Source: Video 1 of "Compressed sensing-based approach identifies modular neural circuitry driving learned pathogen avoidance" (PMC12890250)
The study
The authors ask how exposure to pathogenic bacteria changes the behaviour of the nematode C. elegans towards a bacterial lawn, and which neurons are involved. They film worms on lawns, counting how many are on the lawn, how often they leave, and how long they take to re-enter after touching its edge.

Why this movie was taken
It is one of three movies of the lawn assay at different times of exposure; this one is 2 hours into the assay. In the assay, ten one-day-old adult hermaphrodites are put on a small round lawn on an agar plate, surrounded by a ring of filter paper that keeps them from escaping. The text cites the movie for Pseudomonas aeruginosa PA14 lawns; the caption names neither bacterium nor worm strain (probably wild type). Single greyscale panel, no fluorescent marker. The lawn is the central disc, the worms are the small bright curved shapes, and the pale outer ring is presumably the filter paper. The printed clock runs from 0.0 to 3.5 min, presumably counted from the start of the clip. The assay was imaged at 3 frames per second; no scale bar.

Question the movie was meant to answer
Where are the worms relative to the lawn at this stage of exposure, and how do they behave on it and at its edge?

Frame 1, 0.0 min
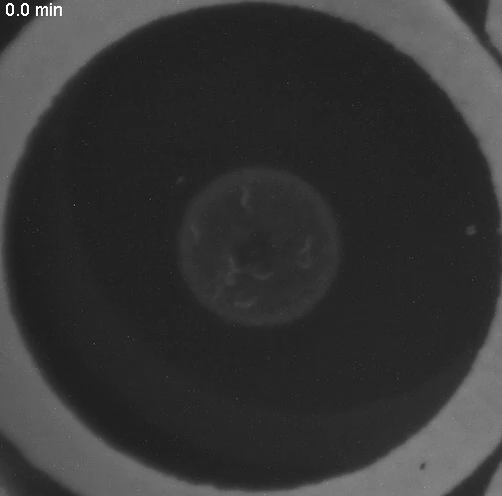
Ten adult hermaphrodites share an arena with one patch of food, and each animal must keep deciding whether to stay on the bacteria, leave, or re-enter. In other work, *C. elegans* generally slows and feeds when it senses bacteria, and its chemosensory and oxygen-sensing neurons help it judge a lawn's odours, metabolites and oxygen level. *Pseudomonas aeruginosa* PA14, the likely lawn here, complicates that choice: worms are attracted to it at first, but abandon the lawn after several hours of infection (PMC11063628), as gut distension and bacterial metabolites turn attraction into avoidance. The experiment asks how far that switch has gone by 2 hours, and whether it acts through leaving, through reluctance to re-enter, or both.

At this moment the population still occupies the food. About nine curved bodies can be made out within the lawn: several crowd together on one side, two form a pair on the other, two lie near the margin, and one faint body stretches from the crowded group toward the nearby rim. Overlap and faint contrast make the count approximate. The lawn's brighter rim probably marks thicker bacterial growth. No clear worm is on the bare agar, although two small compact spots there could be marks or curled animals. Occupancy suggests that avoidance is not yet strong, but a single frame cannot reveal feeding, speed or leaving rate.

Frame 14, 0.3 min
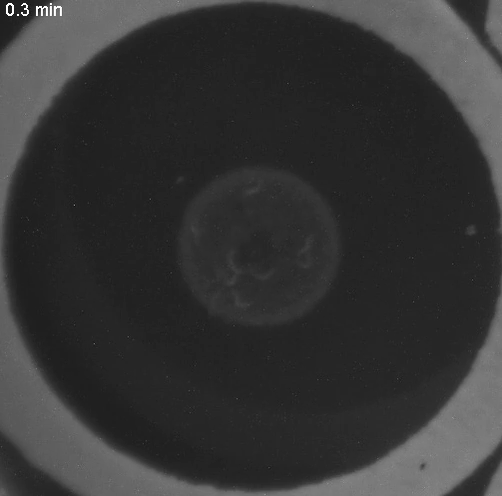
Most worms are staying on the food and moving little, which fits dwelling, the slow, local state in which *C. elegans* feeds, but one animal is already working its way to the edge. This faint body next to the crowded group slides outward through the thick rim, and by 0.3 min the rim bulges slightly where it pushes against it. The paired animals on one side and the worm near the opposite margin hold almost the same places, while those in the crowded group mostly re-bend where they lie. Another animal curls into a crescent and swings toward the nearby rim, shifting less than a body length and remaining inside.

In other work, serotonin from the NSM neurons prolongs dwelling whereas PDF neuropeptide favours roaming, and food leaving arises mainly from the roaming state and is suppressed during dwelling (PMC10752585). Similar circuits probably act here, although early sickness could also slow the animals, and pharyngeal pumping cannot be resolved. So far no worm is outside, and the interval is too short to estimate a leaving rate. The two spots off the lawn have not moved, making marks more likely than active worms.

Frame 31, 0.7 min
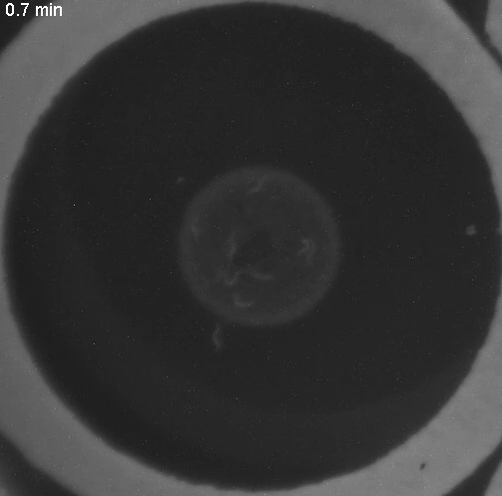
One worm leaves the food, the first clear exit in this clip, while the others keep dwelling. It is the animal that had been sliding outward through the rim: its leading end breaks the edge at about 0.4 min, roughly a third of the body is out by 0.5 min and half by 0.6 min, and by 0.7 min its whole body lies just beyond the edge in a crawling wave. It advances only about a body length in this time and shows no visible retreat.

In other work on *E. coli* lawns, worms that reach the edge most often poke the head out and then reverse, and leaving is a rarer, distinct act that usually follows roaming (PMC10752585). This animal carried straight on outward, and its steady approach to the edge fits a roaming bout rather than an accidental crossing. PA14 cues may already be lowering the lawn's value, but one exit cannot show that. Of the remaining worms, one glides about half a body length clear of the crowded group and the paired animals coil together and then uncoil, while the rest re-bend. Leaving is an individual decision here, not a mass escape.

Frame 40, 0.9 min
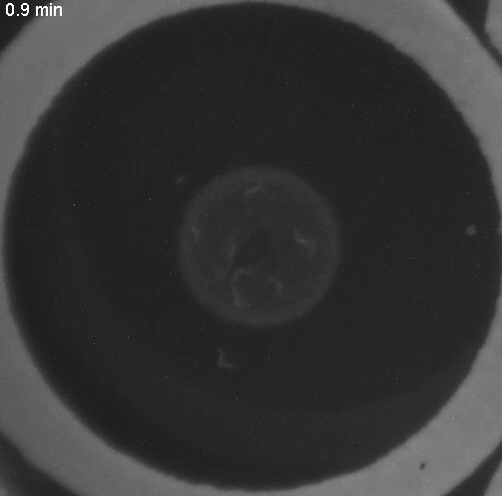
The departed worm keeps crawling away from the food rather than correcting its exit. It gains most of a body length, so bare agar now separates its tail from the lawn, and its leading end bends sharply to one side as it moves. This bend could be an ordinary crawling wave or the start of a turn. In other work, worms that have just lost food search locally with frequent reversals and sharp turns, driven partly by AWC olfactory neurons and AIB interneurons. No reversal shows here, though a brief one could fall between images taken 6 s apart, and the direction it will take remains open.

On the lawn, not every worm is strictly dwelling. Between 0.8 and 0.9 min two animals in the crowded group separate: one slides more than half a body length away, toward the margin rather than the centre, while its neighbour curls beside the crescent-shaped worm. They probably made a short bout of movement within the food patch. The others re-bend or stay put, and no second worm crosses the edge.

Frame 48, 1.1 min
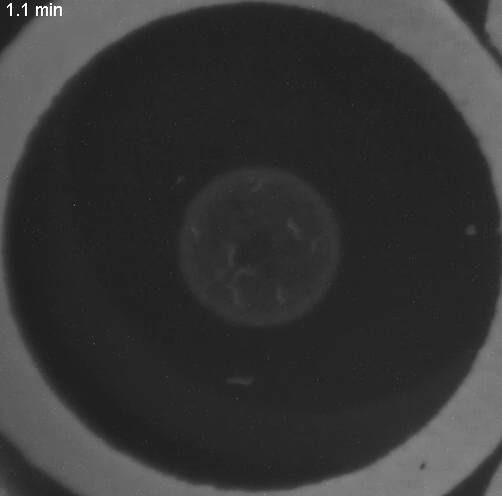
The worm that left is still crawling forward on bare agar, but it has turned from heading straight away from the food to lying roughly parallel to the lawn's edge. Each new posture seems to begin near where the leading end last lay, as expected if the body follows the head without reversing. The earlier sharp bend therefore probably belonged to a curving forward path. The gap to the lawn still widens to about one and a half body lengths, so the worm is not yet returning. In other work, small head-steering biases curve such paths along odour gradients, and this animal may be sampling the lawn's odour as it searches, but chance wandering would look the same.

The worms on food remain mostly dwelling. The paired animals move apart, one gliding more than half a body length around the lawn at the same distance from its centre and the other edging toward the rim, and the crescent-shaped worm straightens in place. About eight bodies are distinguishable on the lawn, which with the one outside makes nine, and no second worm leaves, so 2 h of exposure has not made the lawn broadly repulsive.

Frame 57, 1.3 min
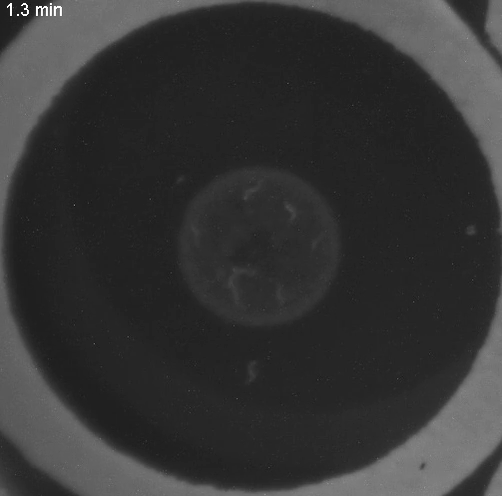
The worm outside the lawn has turned back toward its food, the first sign in this clip of a possible return. At 1.2 min one end bends toward the lawn, and by 1.3 min the whole body points at it and the gap has narrowed. This end probably is the head steering a tight turn, but head and tail cannot be told apart, so a reversal is possible. In other work, falling food odour raises turning through AWC and AIB, and rising odour suppresses it. PA14 odour may still attract this worm, although a chance turn could look the same. It has not touched the edge, so its willingness to re-enter is untested.

On the lawn, worms make short local moves. One glides back into the crowded group and overlaps its neighbours, which probably explains the lower visible count. Another moves a little over half a body length toward the margin, and the worm near the rim extends inward. No second exit is visible.

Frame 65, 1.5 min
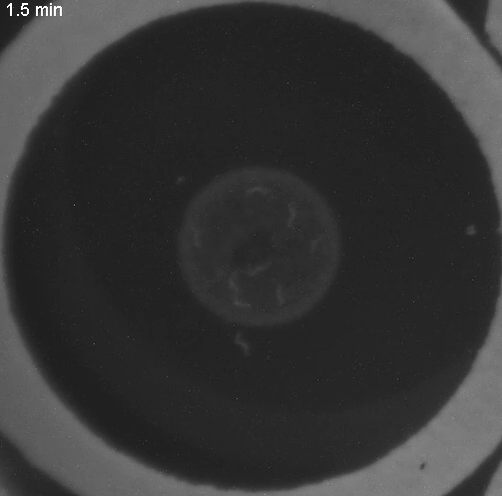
The departed worm is closing in on its food, so its turn is now a sustained approach. At 1.4 min it bends into a tight hook with one end swinging sideways, roughly parallel to the lawn's edge. By 1.5 min it has uncurled and advanced about two-thirds of a body length, leaving its leading end less than half a body length from the rim. That detour suggests a course correction, which may mean it is steering on bacterial odour. In other work, AWC and AIY help hold forward runs when food odour rises, but one track cannot prove odour guidance. It has not visibly touched the lawn, so the re-entry delay has not begun.

On the food, the overlapped group resolves again: one worm slides free toward the interior, while its neighbour bends one end toward the margin. The others mostly re-bend locally. About eight bodies are distinct, and none leaves, so the lawn still retains most of the population.

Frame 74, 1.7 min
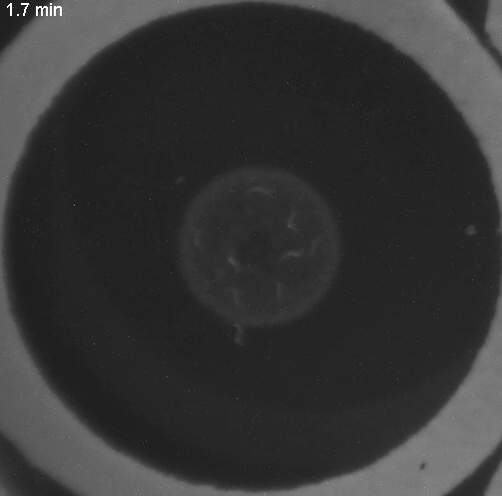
The worm that left has reached the lawn's margin and paused there, opening the re-entry decision this assay measures. It advances roughly a third of a body length by 1.6 min, putting its leading end at the rim, then gains almost nothing by 1.7 min, with most of its body still on bare agar. At this edge its head would meet bacterial surface, concentrated odours and metabolites, and locally lower oxygen. In other work, dopaminergic neurons sense bacterial texture and slow the worm on entry (PMC4872038), while PA14 exposure may make worms slower to enter, which is what this assay tests. A halt of about 0.1 min fits ordinary slowing, sampling or early hesitation.

On the food, two worms make short roaming bouts. One glides more than a body length across the interior toward the once-paired animals; another moves most of a body length inward from the crowded group. Its neighbour draws back from the margin. About eight bodies remain on the lawn, and none leaves.

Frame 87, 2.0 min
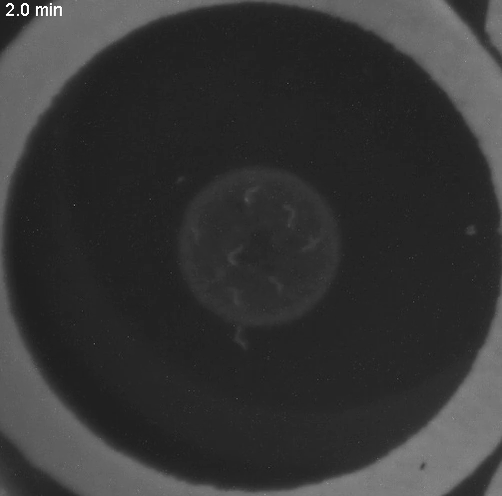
The worm at the lawn's edge still has not re-entered, so its pause now looks like real hesitation rather than a momentary slowing. It has stayed there for about 0.4 min, with its leading end at the rim. Its outer end creeps outward by about a fifth of a body length until nearly the whole body shows on bare agar, so it has probably drawn back slightly, though straightening could add to this. It neither advances nor flees, as if attraction and aversion were nearly balanced. In other work, PA14 phenazines rapidly switch on DAF-7 in the ASJ sensory neurons, yet this alone does not make worms avoid the lawn, which also needs gut infection and bloating (PMC6884406). At 2 h such infection may have barely begun, and normal edge sampling, local oxygen or fatigue could also hold the worm; there is no control worm for comparison.

On the lawn, one worm glides toward the margin by 1.8 min and overlaps the animal already there. The rest stay mostly still until 1.9 min, then several re-bend by 2.0 min, probably in small feeding or roaming adjustments. About eight bodies remain on the food, and none leaves.

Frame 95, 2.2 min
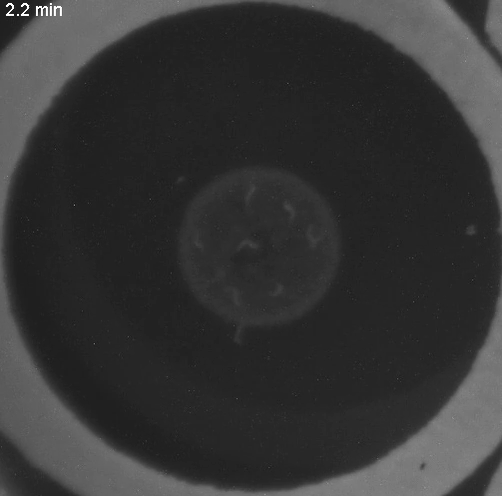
The hesitating worm makes a brief push at the food after about half a minute of near stillness. It hardly moves until 2.1 min. By 2.2 min its outer end has drawn in by roughly a third of a body length, and its leading part merges with the bright rim. About half its body is still outside, roughly 0.6 min after first contact, so this is only a partial entry and it could still back out. Coming after the slight draw-back, the push suggests that the worm is probing the edge back and forth rather than resting against it. Attraction is evidently not gone, but edge sampling could look the same, and one push cannot say which drive is winning.

On the lawn, the central worm straightens, then glides more than half a body length onto the dark patch in the middle. The others re-bend or shift locally, including the overlapping animals near the margin. None visibly leaves, so exposure still has not driven a mass departure.

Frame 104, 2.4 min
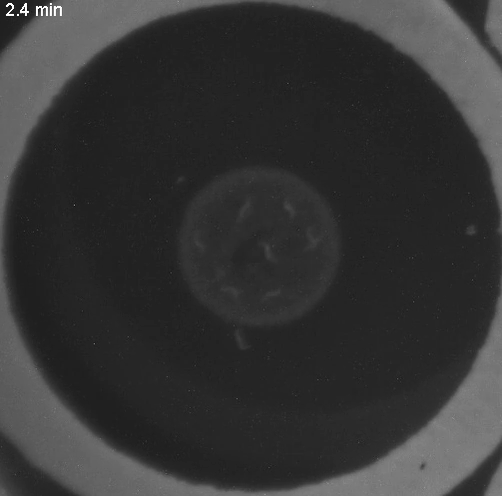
The worm at the edge backs off after its push, so attraction has not yet won. Its outer end moves outward by about a quarter of a body length by 2.3 min, and by 2.4 min its whole body is visible on bare agar, with a narrow gap between its near end and the rim. The same end still seems to face the lawn, which suggests a short reversal. In other work, worms trained for 24 h on *P. aeruginosa* back away reflexively from a drop of it, using the backward command interneurons AVA, AVD and AVE, while naive worms do not (PMC9548130). Whether 2 h is enough for such a reflex is unknown, and ordinary edge sampling remains possible. About 0.7 to 0.8 min after contact, re-entry is still pending.

On the food, the central worm glides most of a body length and then turns sharply, and another near the rim moves inward. The rest re-bend or shift locally, and none leaves, so retention inside coexists with reluctance at the edge.

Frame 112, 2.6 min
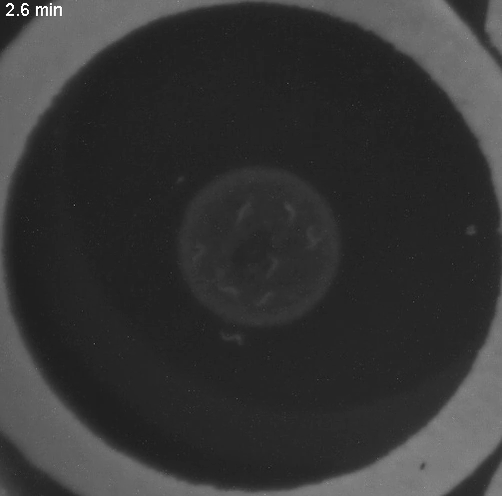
The worm outside turns aside after its retreat, so re-entry is put off again. By 2.5 min the end nearest the lawn swings sideways into a hook, and by 2.6 min the body lies in a crawling wave roughly parallel to the edge, with bare agar still between it and the rim. The outer end stays put while the hook forms and then trails in by about a third of a body length as the other end extends along the lawn, as expected if the head is leading a new forward course. Backing followed by a turn is a standard way for *C. elegans* to change heading; in other work, AIB and RIM help link the reversal to the turn, and SMD and RIV motor neurons shape the bend. The worm stays near the food about 1 min after first contact, which suggests mixed attraction and reluctance rather than flight, although it could simply be searching.

On the lawn, the central worm glides about half a body length toward the margin. The others mainly re-bend, and none leaves.

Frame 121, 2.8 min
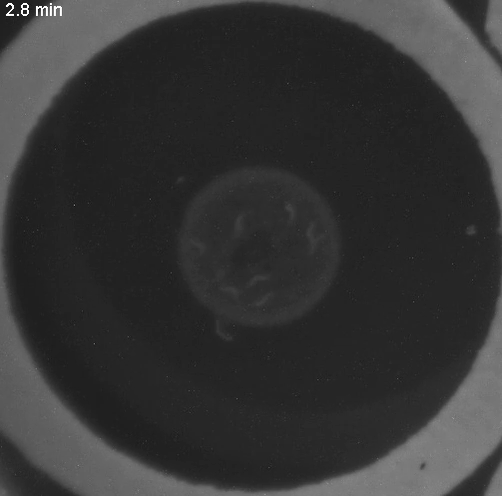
The worm outside returns to the lawn for a second attempt, so its turn aside was a detour rather than abandonment. It first slides a short way along the edge by 2.7 min. By 2.8 min its leading end has swung sharply toward the bacteria and meets the rim, with the rest of the body trailing in an L shape on bare agar. About 1.2 min after first contact, it still has not re-entered. Repeated approach after backing off suggests that attraction persists and reluctance acts mainly at contact. In other work, head-motor neurons such as SMB and SMD steer forward crawling up odour gradients; that may be happening here, but local search near an edge could also bring the worm back.

On the food, the central worm curves through about half a body length or more toward its neighbours near the margin, while the others re-bend or shift slightly. About eight remain and none leaves, so retention still holds.

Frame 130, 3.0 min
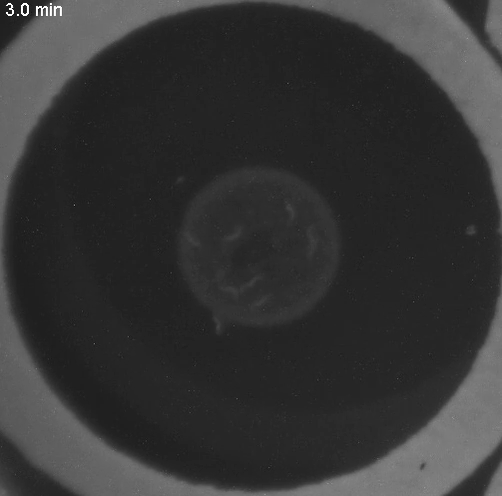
The worm at the edge makes a second push onto the food, but slowly. By 2.9 min its trailing body has straightened out of the L and follows the leading end. By 3.0 min that leading part merges with the rim and the outer end has drawn in by roughly a third of a body length. About 1.4 min after first contact, much of the body is still outside. The push at 2.2 min looked much the same and failed, so this is not yet re-entry.

In other work, the dopaminergic CEP neurons of the head respond as a worm enters a bacterial lawn, and the dorsal CEPs play the main part in slowing it (PMC4872038), which could explain the slow advance without aversion. PA14-induced reluctance, or resistance from a thick rim, would look similar.

On the lawn, one worm curves about half a body length before settling, and two neighbours come nearly end to end. The overlapping pair near the opposite margin now blends into one outline. None leaves, so retention still contrasts with slow re-entry.

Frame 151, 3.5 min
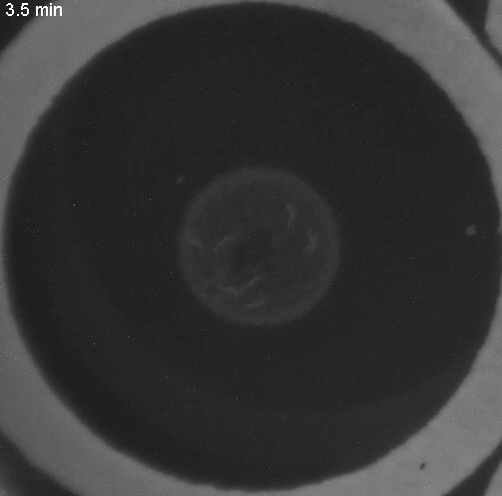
The worm at the edge finally re-enters the food, so its second push succeeds where the first failed. Its outer end draws in steadily: by 3.1 min only a short tail remains outside, by 3.2 to 3.3 min a small nub, and by about 3.4 min the rim is smooth again. That puts re-entry roughly 1.8 min after first contact, including the retreat and detour. It goes in at the same point on the rim where it came out, almost a body length along the edge from where it first touched and stalled. It may be following its own outward track or a breach in the rim, or the match may be chance. A faint short body is still visible just inside the rim at the end, so the worm has probably stopped in the thick bacteria there.

Attraction therefore outlasted any reluctance. Slower re-entry is one form that PA14 avoidance could take, but one worm without a control cannot show that here.

On the lawn the others only re-bend or shift slightly, as in dwelling, and none leaves. The clip ends with no active worm visible on bare agar after a single exit, so at 2 h the food still holds the population, while hesitation at its edge may be an early sign of avoidance.

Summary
A *C. elegans* population on food divides its time between dwelling, roaming and leaving, as sensory neurons weigh bacterial cues against the animal's internal state. In other work, dopamine and serotonin slow worms on food, while PA14 infection gradually makes the lawn aversive over several hours (PMC11063628).

Nine of the ten worms can be followed, eight of them on the lawn throughout. They mostly re-bend in place, with short glides within the food. The ninth slides out through the rim from 0.0 min, leaves at 0.4 to 0.7 min, gets about two body lengths away, and runs parallel to the edge at 1.1 min. It turns back by 1.3 min and reaches the rim at 1.6 min. It then stalls, probes inward at 2.2 min, backs off by 2.4 min, turns aside at 2.6 min and returns at 2.8 min. It is inside by about 3.4 min, roughly 1.8 min after first contact. Attraction therefore persisted despite apparent hesitation, whose cause remains unknown.

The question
The movie answers this partly. The worms' location is clear: at 2 h eight visible worms stay on the lawn from 0.0 to 3.5 min, and at most one active worm is on bare agar. The tenth is never seen; it may be hidden or absent. In the companion clips, which show what looks like the same arena, about four of nine visible worms are already outside at the start at 8 h, and at 14 h nearly all nine are off the lawn. The 2 h clip is therefore an early stage, before evacuation. On the lawn the worms mainly dwell. At the edge, one worm leaves (0.4 to 0.7 min), contacts the rim (1.6 to 1.7 min), retreats (2.3 to 2.6 min) and re-enters (3.0 to 3.4 min). On *E. coli*, worms leave about once per 95 min and usually stay out 1 to 2 min (PMC10752585); this excursion lasted roughly 2.7 min. One exit and one re-entry give no reliable rates, and without a harmless-lawn control the delay cannot be assigned to PA14.

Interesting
1. The outside worm approaches readily but stalls and backs off at the rim. Attraction may act at a distance and aversion at contact. I am sure of the sequence, but not of the cause. Track many re-entries on PA14 and harmless OP50, with odour-only and contact-only cues, and silence candidate sensory neurons.

2. The worm re-enters at the point where it left, almost a body length along the rim from where it first stalled. Its outward passage may have opened the thick rim or left a trail it could follow. I am sure of the match in place, but chance could produce it. Compare exit and entry points over many worms, and breach the rim by hand elsewhere.

3. Two worms overlap near one margin from about 1.8 min and are still close at 3.5 min. They may share a rich feeding spot, or prefer company or low oxygen. I am moderately sure of the pairing, and unsure that it exceeds chance. Compare contact durations with simulated movement, vary oxygen, and test *npr-1* mutants.

